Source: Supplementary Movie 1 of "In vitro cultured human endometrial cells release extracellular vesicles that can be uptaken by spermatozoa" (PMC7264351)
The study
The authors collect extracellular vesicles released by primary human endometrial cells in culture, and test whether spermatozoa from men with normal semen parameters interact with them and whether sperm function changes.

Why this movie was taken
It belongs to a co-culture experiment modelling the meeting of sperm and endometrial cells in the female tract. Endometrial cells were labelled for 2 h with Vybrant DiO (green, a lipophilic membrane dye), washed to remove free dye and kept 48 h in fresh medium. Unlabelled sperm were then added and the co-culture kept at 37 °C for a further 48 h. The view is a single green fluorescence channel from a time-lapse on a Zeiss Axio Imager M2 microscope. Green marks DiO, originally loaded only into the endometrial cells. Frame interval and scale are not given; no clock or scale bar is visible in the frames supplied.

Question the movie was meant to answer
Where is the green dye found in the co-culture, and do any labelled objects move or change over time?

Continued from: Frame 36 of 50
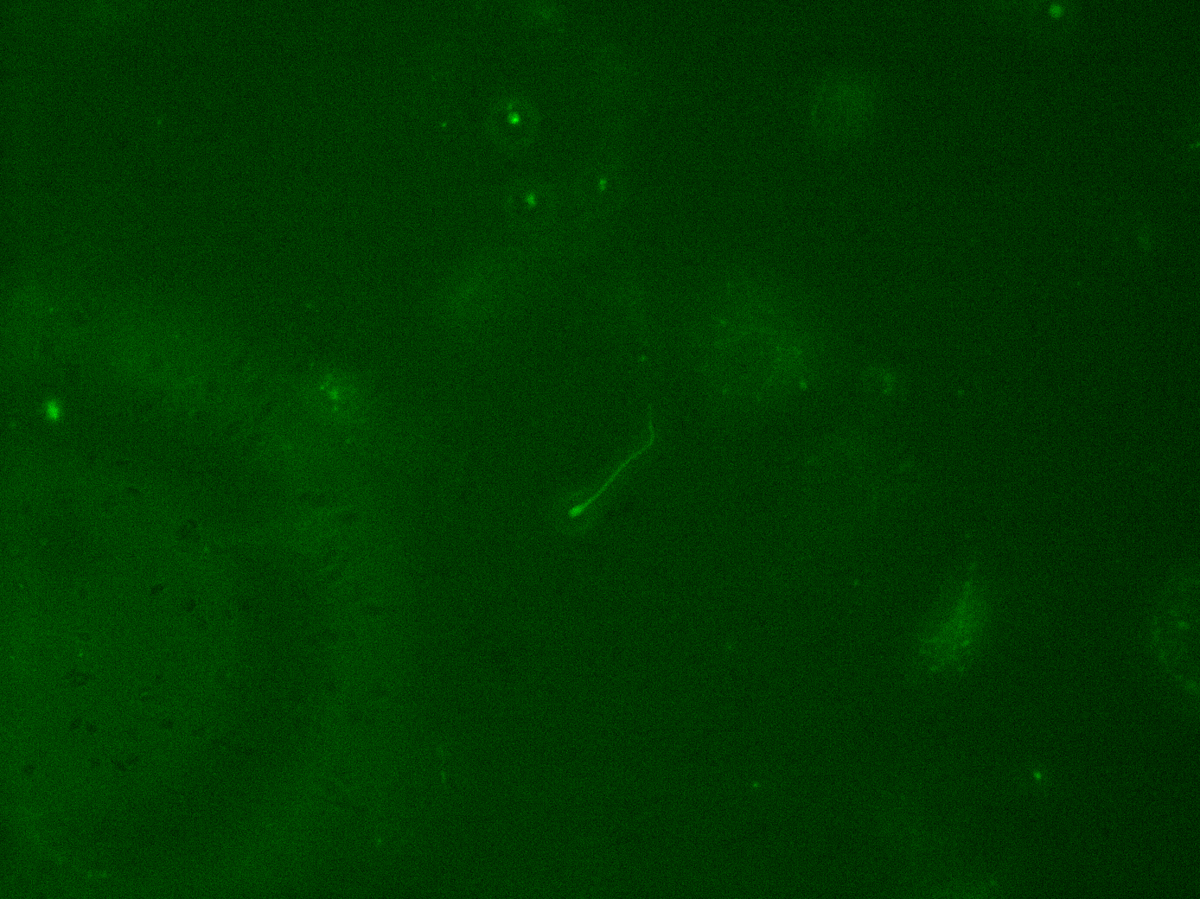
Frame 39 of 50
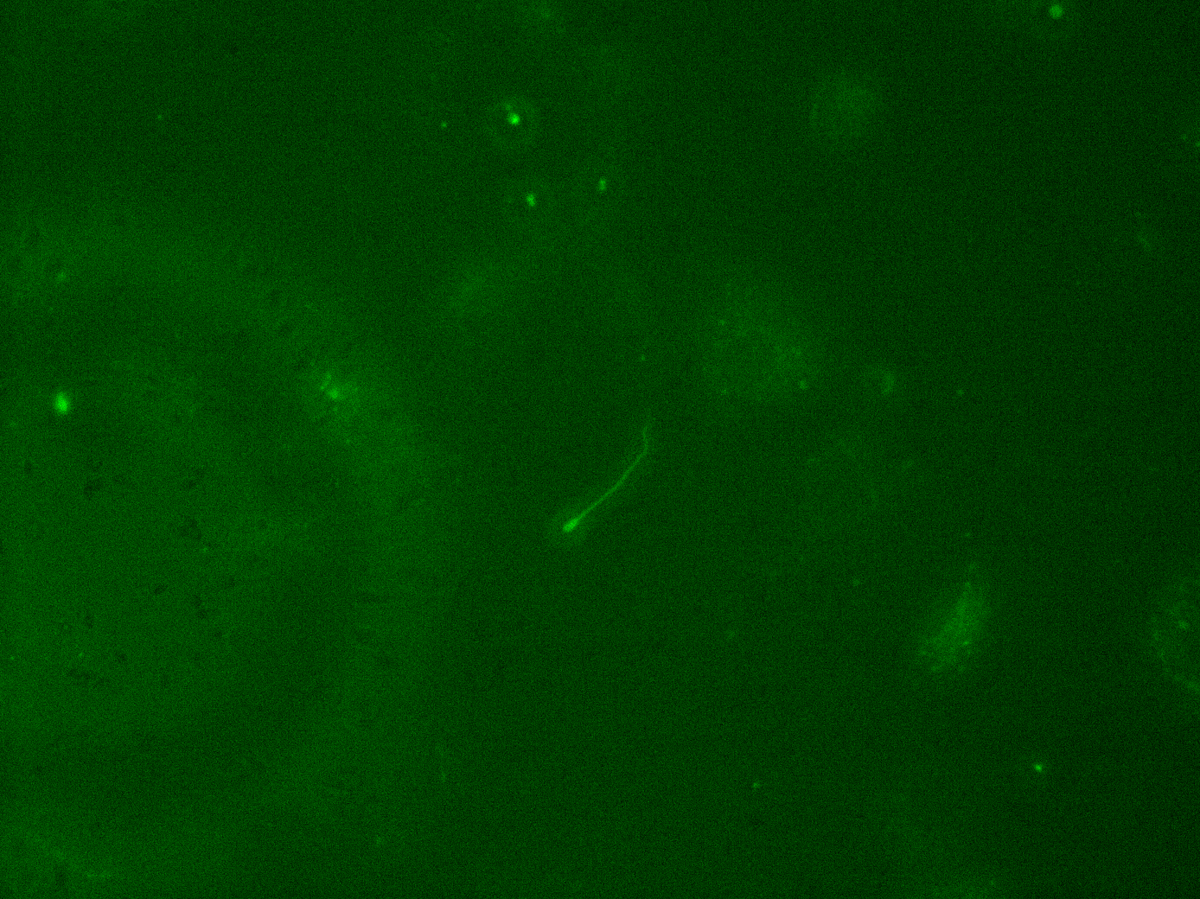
The spermatozoon makes a small net advance: head and distal tail both shift about one head length, roughly head first, so this is movement of the whole cell rather than recoil alone. Most of it comes as the distal bend disappears and the flagellum straightens. A bend of the original sense then returns at nearly the same place, first as part of an S and later with the more proximal tail curving the same way. The opposite stroke was never seen, so it was probably missed between frames. The head yaws by about 20° as the tail straightens, then turns back by a similar amount. Its surrounding glow also tightens while stationary labelled spots keep theirs, so the head is probably starting to shift in depth.

The bright body and one distant particle drift differently from this shift, so flow is unlikely to explain it. That favours weak thrust and weakens the case for a fixed pivot, though surface drag remains possible.

A compact labelled particle enters near the bright body and appears to move much faster; without a visible tail, it could be drifting debris or a sperm head. The endometrial cells hold still, with no visible dye transfer.

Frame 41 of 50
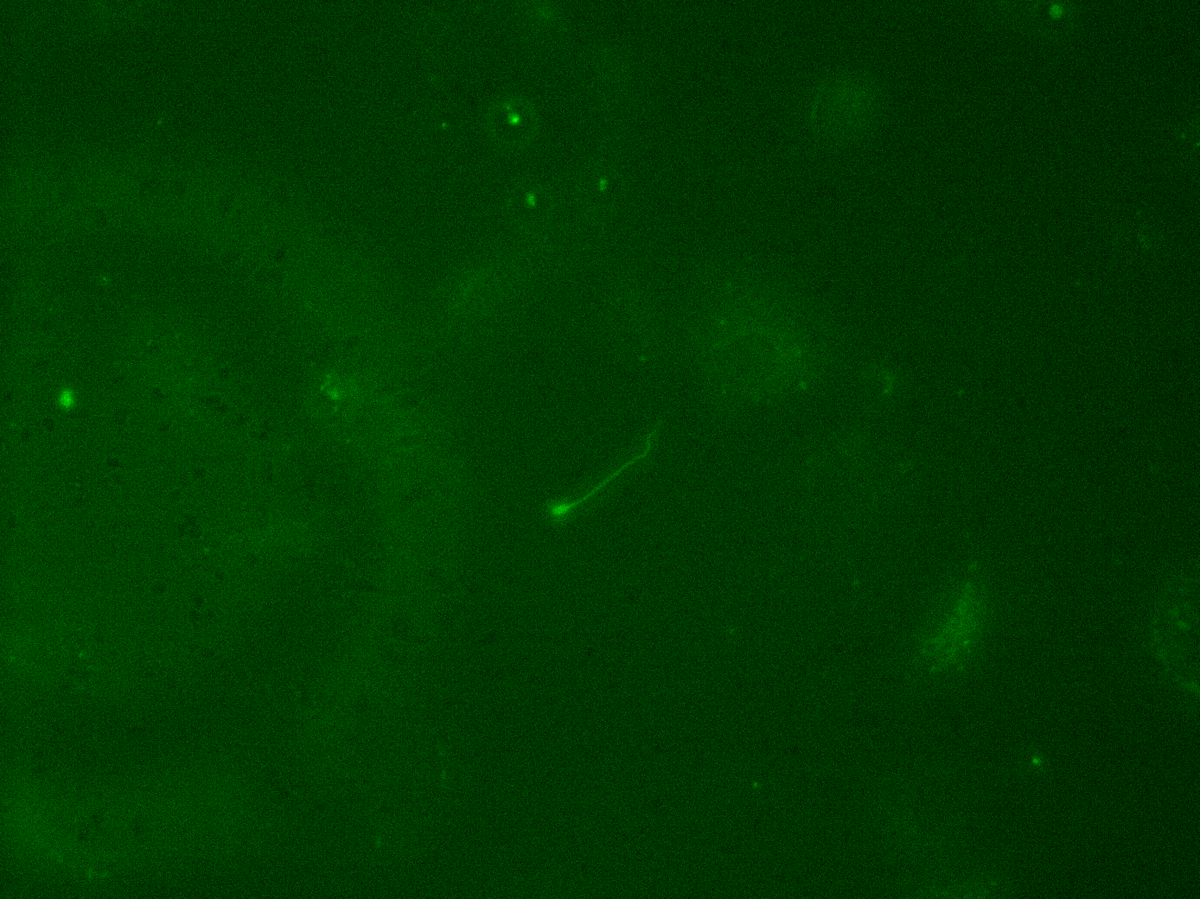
The spermatozoon swings round and its head changes depth, with no forward advance. The part of the flagellum near the head first curves more deeply, in the same sense as the sharp distal bend, then mostly straightens, while the distal bend stays almost fixed and the tip ends in a small S. Dynein activity probably rose and fell along the proximal axoneme, although an unseen beat could link the same shapes.

The head yaws by about 20° and ends roughly one head length away, mostly sideways. The tail tip shifts the opposite way, so the cell turns about a point in its distal tail. Over the same views the head becomes blurred and broader while stationary labelled spots stay equally sharp, so the cell, not the microscope focus, has moved: the head end has tilted up or down out of its earlier plane. A head held flat on the surface would not do this, which further weakens my suggestion of a pivot at the head; sideways thrust, an out-of-plane stroke or light contact by the distal tail would fit better. The bright body and one distant particle move much less, so flow alone is a poor explanation.

The faster compact particle seems to reverse direction, which argues against steady drift, but its identity between frames is uncertain and no tail shows. The endometrial cells hold still, with no visible dye transfer.

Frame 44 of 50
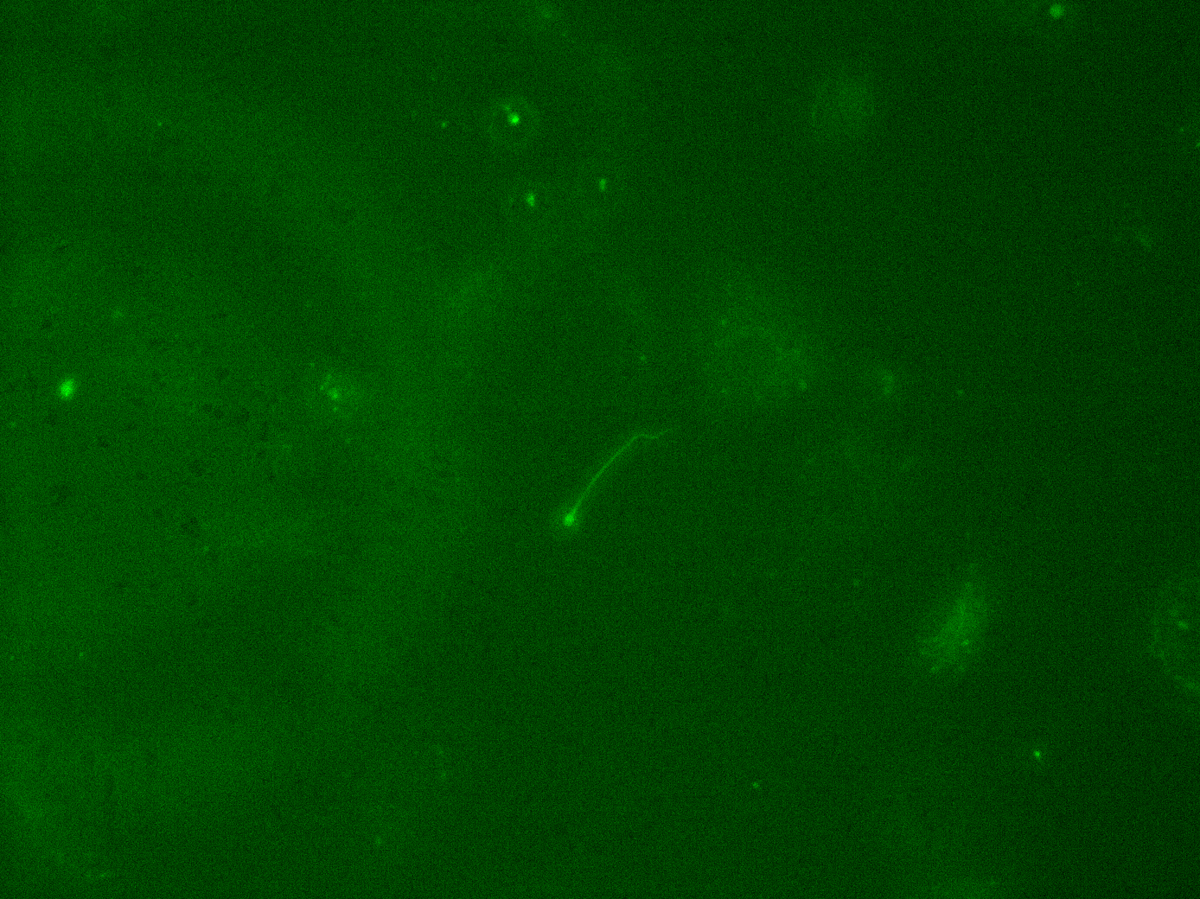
The spermatozoon reverses its flagellar bend almost in place. The straight tail first takes on a mild S, with a new mid-tail bend opposing the curve near the head. The next view shows one broad arc in that new sense, already kinked about three-quarters of the way to the tip, and the arc then flattens proximally while the kink remains. Dyneins on the opposite side of the axoneme probably dominated in turn, though the reversal itself went unsampled, so bend travel cannot be followed here.

The head yaws by about 50° at the reversal and shifts by nearly its own length, mostly sideways, while the bright body and one distant particle drift another way, so flow is a poor explanation. The head stays blurred and rounded while stationary labelled spots remain sharp, so it is still out of its earlier plane. The stroke therefore probably has an out-of-plane part, as is known for human sperm [PMC8249298], and flat projections of the tail will miss some of its bending.

The faster compact particle wanders and blurs without a tail, favouring Brownian motion near focus over swimming. Some dark specks, including one cluster, stay fixed; others cannot be matched between frames. The endometrial cells hold still, with no visible dye transfer.

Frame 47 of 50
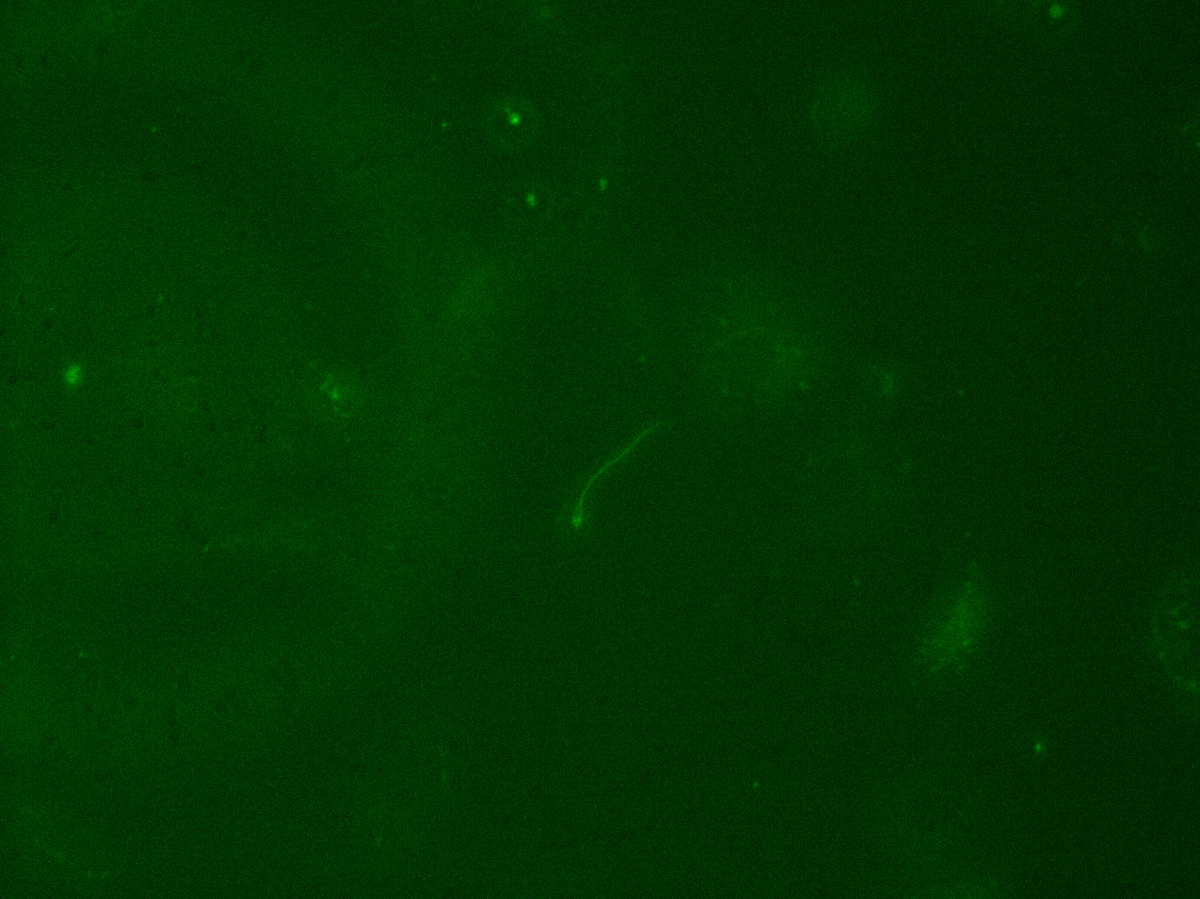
The spermatozoon is still beating, but every view here shows its tail bent the same way. The distal kink opens into a smooth arc, the arc flattens, and the last view has a clear bend in the third nearest the head, with a nearly straight tail beyond it. A bend reappearing near the base probably belongs to a new beat, so the opposite stroke fell between frames. A beat biased to one side by uneven dynein activity is also possible.

The head yaws by about 20° and ends less than its own length to one side, so this stroke yields recoil, not progress. Its blur lessens from view to view, so the head end is coming part of the way back toward its earlier plane, as a tilting or rolling cell would. The bright body drifts slowly and steadily, while another small particle moves a different way.

A share of the dark specks keep their places and the others cannot be tracked, so whether any are unlabelled sperm stays open. The endometrial cells hold still, and label dims everywhere together, giving no sign of dye transfer.

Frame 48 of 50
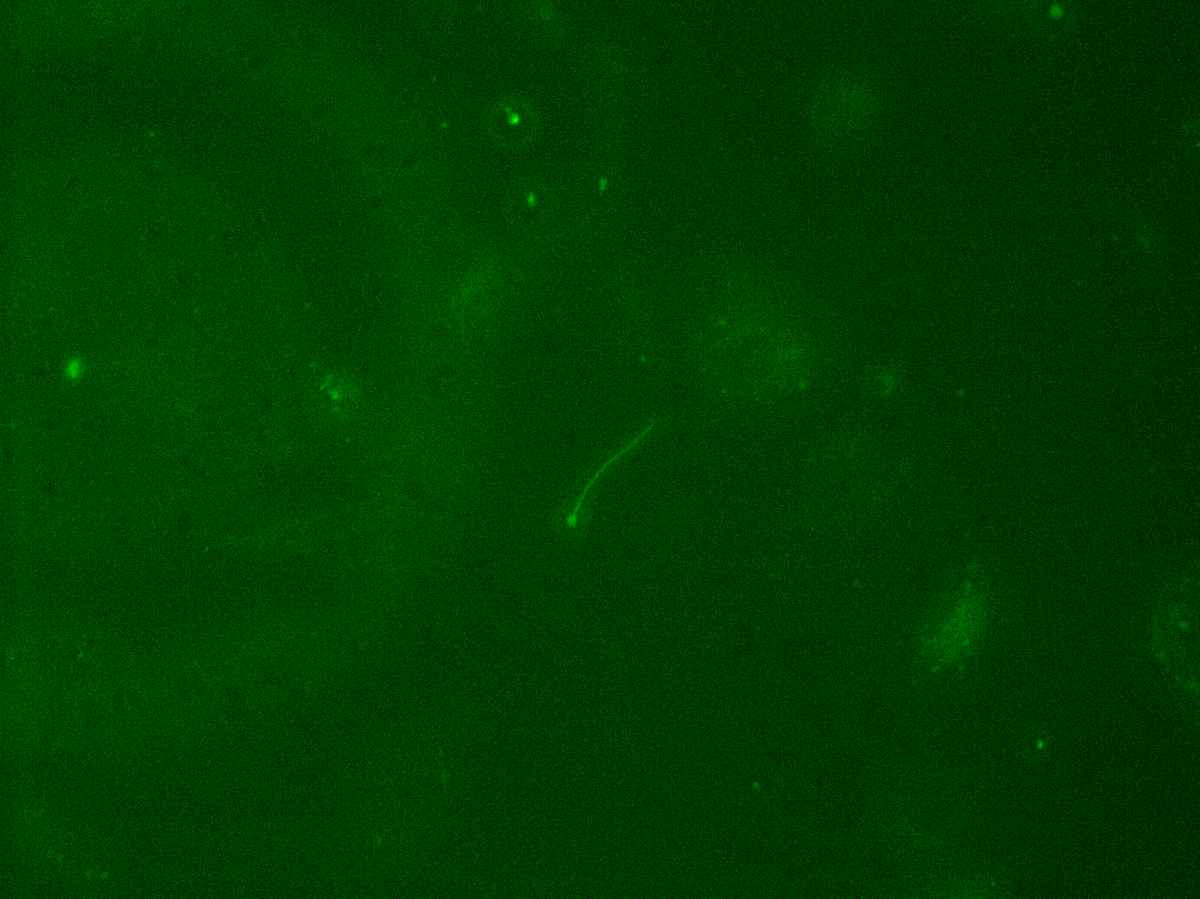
The spermatozoon passes its newest bend along the flagellum: the curve that was concentrated in the third nearest the head broadens into a gentler arc of the same sense reaching toward mid-tail, and the base straightens. This is what head-to-tip travel of a dynein-driven bend would produce, and it fits the basal bend of frame 47 being the start of a beat, though partial relaxation of that bend could look alike. Yet another view without the opposite stroke slightly favours a one-sided beat. Sampling at nearly the beat period could give the same run of shapes.

The head yaws by about 10 to 15° and shifts less than half its length, mostly sideways, while the distal tail stays almost in place: recoil again, not swimming. The bright body and one distant particle both continue their slow drift the same way, in a direction unlike the head's shift, so weak flow does not explain it.

The endometrial cells and their puncta hold still. Label and background brighten together, so the last dimming was probably an illumination change, and no dye transfer is visible.

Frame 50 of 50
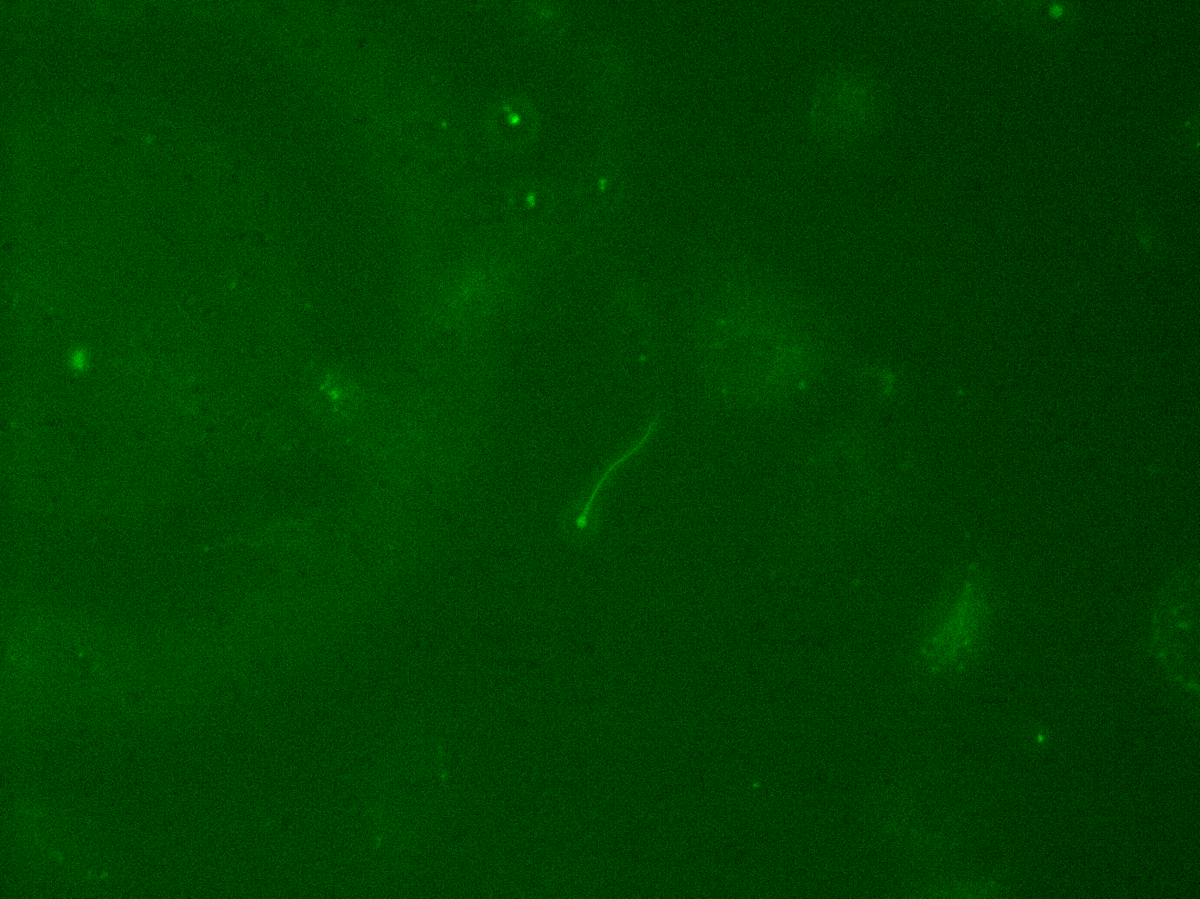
The spermatozoon ends the movie still beating. Its gentle arc first flattens, then the flagellum forms an S, with a mid-tail bend of the old sense and an opposite bend in the distal third. Because the distal tail had been nearly straight, a head-to-tip wave would have needed an unseen beat to put that bend there; distal bending in place is also possible. Opposite curvature weakens the one-sided beat suggested in frame 48. The head shifts sideways and slightly backward by about two-thirds of its length with little yaw, while the distal tail hardly moves, so thrust remains weak.

The bright body and two small particles drift in roughly similar directions, but a third does not, and the head's shift differs.

The endometrial cells and their puncta hold still. Label persists on the sperm's head and tail, so a labelled sperm stayed motile throughout, but no transfer was seen. Vesicles, direct contact and residual dye all remain possible routes.

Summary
Endometrial cells release membrane vesicles into fluid that sperm must cross, so endometrial lipid could reach the sperm membrane. DiO reports where that lipid dye is now. The endometrial cells kept theirs as grainy puncta, probably endosomes and lysosomes, and held their places from frame 2 to 50. One spermatozoon carried dye on head and flagellum throughout. Its flagellum bent to both sides from frame 5 to the end, so ATP and dynein still drove its axoneme.

The cell travelled little. Its tail tip began at or over an endometrial cell (frame 2), then drew away, and the head's net shift was roughly half the cell's length. About two-thirds of that came by frame 14; later strokes mostly gave yaw of up to about 60° and recoil, with small advances such as frames 32 and 39. From about frame 39 to 46 the head also left its earlier focal plane while stationary spots stayed sharp, then partly returned, so the cell tilted or rolled. Sampling was too coarse to measure the beat. An out-of-focus haze crossed part of the field from about frame 19, and free particles drifted. Times can be given only as frame numbers.

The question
The movie answers this partly. Dye is in endometrial cells, along one sperm's head and tail, and in scattered spots and drifting bodies (frames 2, 14, 32, 50). The labelled sperm clearly moves and changes shape (compare frames 14, 32, 39 and 50); endometrial cells and several bright spots do not, while other particles drift. The movie does not show how the sperm acquired its dye: it was already labelled at frame 2, and its head signal, compared with a stationary spot, ended within about a tenth of its starting level, so no uptake is seen. Vesicles, direct contact and residual dye remain possible, and green autofluorescence is not excluded. Unlabelled sperm are not identifiable, so the labelled fraction is unknown.

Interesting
First, the label runs along the whole flagellum, apart from brief brighter nodes (frames 4, 7, 9). Lipid dye may have spread through the sperm membrane, but many unresolved vesicles could look alike. In other work, proteins from seminal vesicles go mainly to the human sperm flagellum [PMC11466262], yet lipophilic dyes can also reach cells without vesicles, carried by proteins or lipoproteins [PMC5699187]. Confidence in the route is low. Purified labelled vesicles, vesicle-depleted medium, free-dye and unstained controls, with a protein vesicle marker, would separate these.

Second, the sperm beats but advances mostly early. The paper's other movie shows a labelled sperm covering more than two cell lengths in 15 frames, so label alone need not stop progress, although its conditions and frame interval are unknown to me. Weak thrust or loose adhesion after long culture could explain the slowing. The head's change of depth argues against a rigid, flat hold: tethering by the head is known to prevent rolling [PMC5680276], while free human sperm roll and beat out of plane [PMC8249298]. I am fairly sure of the slowing per frame, unsure of its cause. High-speed imaging of labelled and unlabelled sperm, on adhesive and non-adhesive surfaces, would test this.

Third, the bright body (frames 14 to 50) and two particles far from it drift broadly the same way over most of the movie, so weak flow is likely, though a particle elsewhere moves differently. The sperm's net shift largely opposes it, so passive drift is unlikely. Rheotaxis is only a guess; controlled flow reversal with tracer beads would test it.

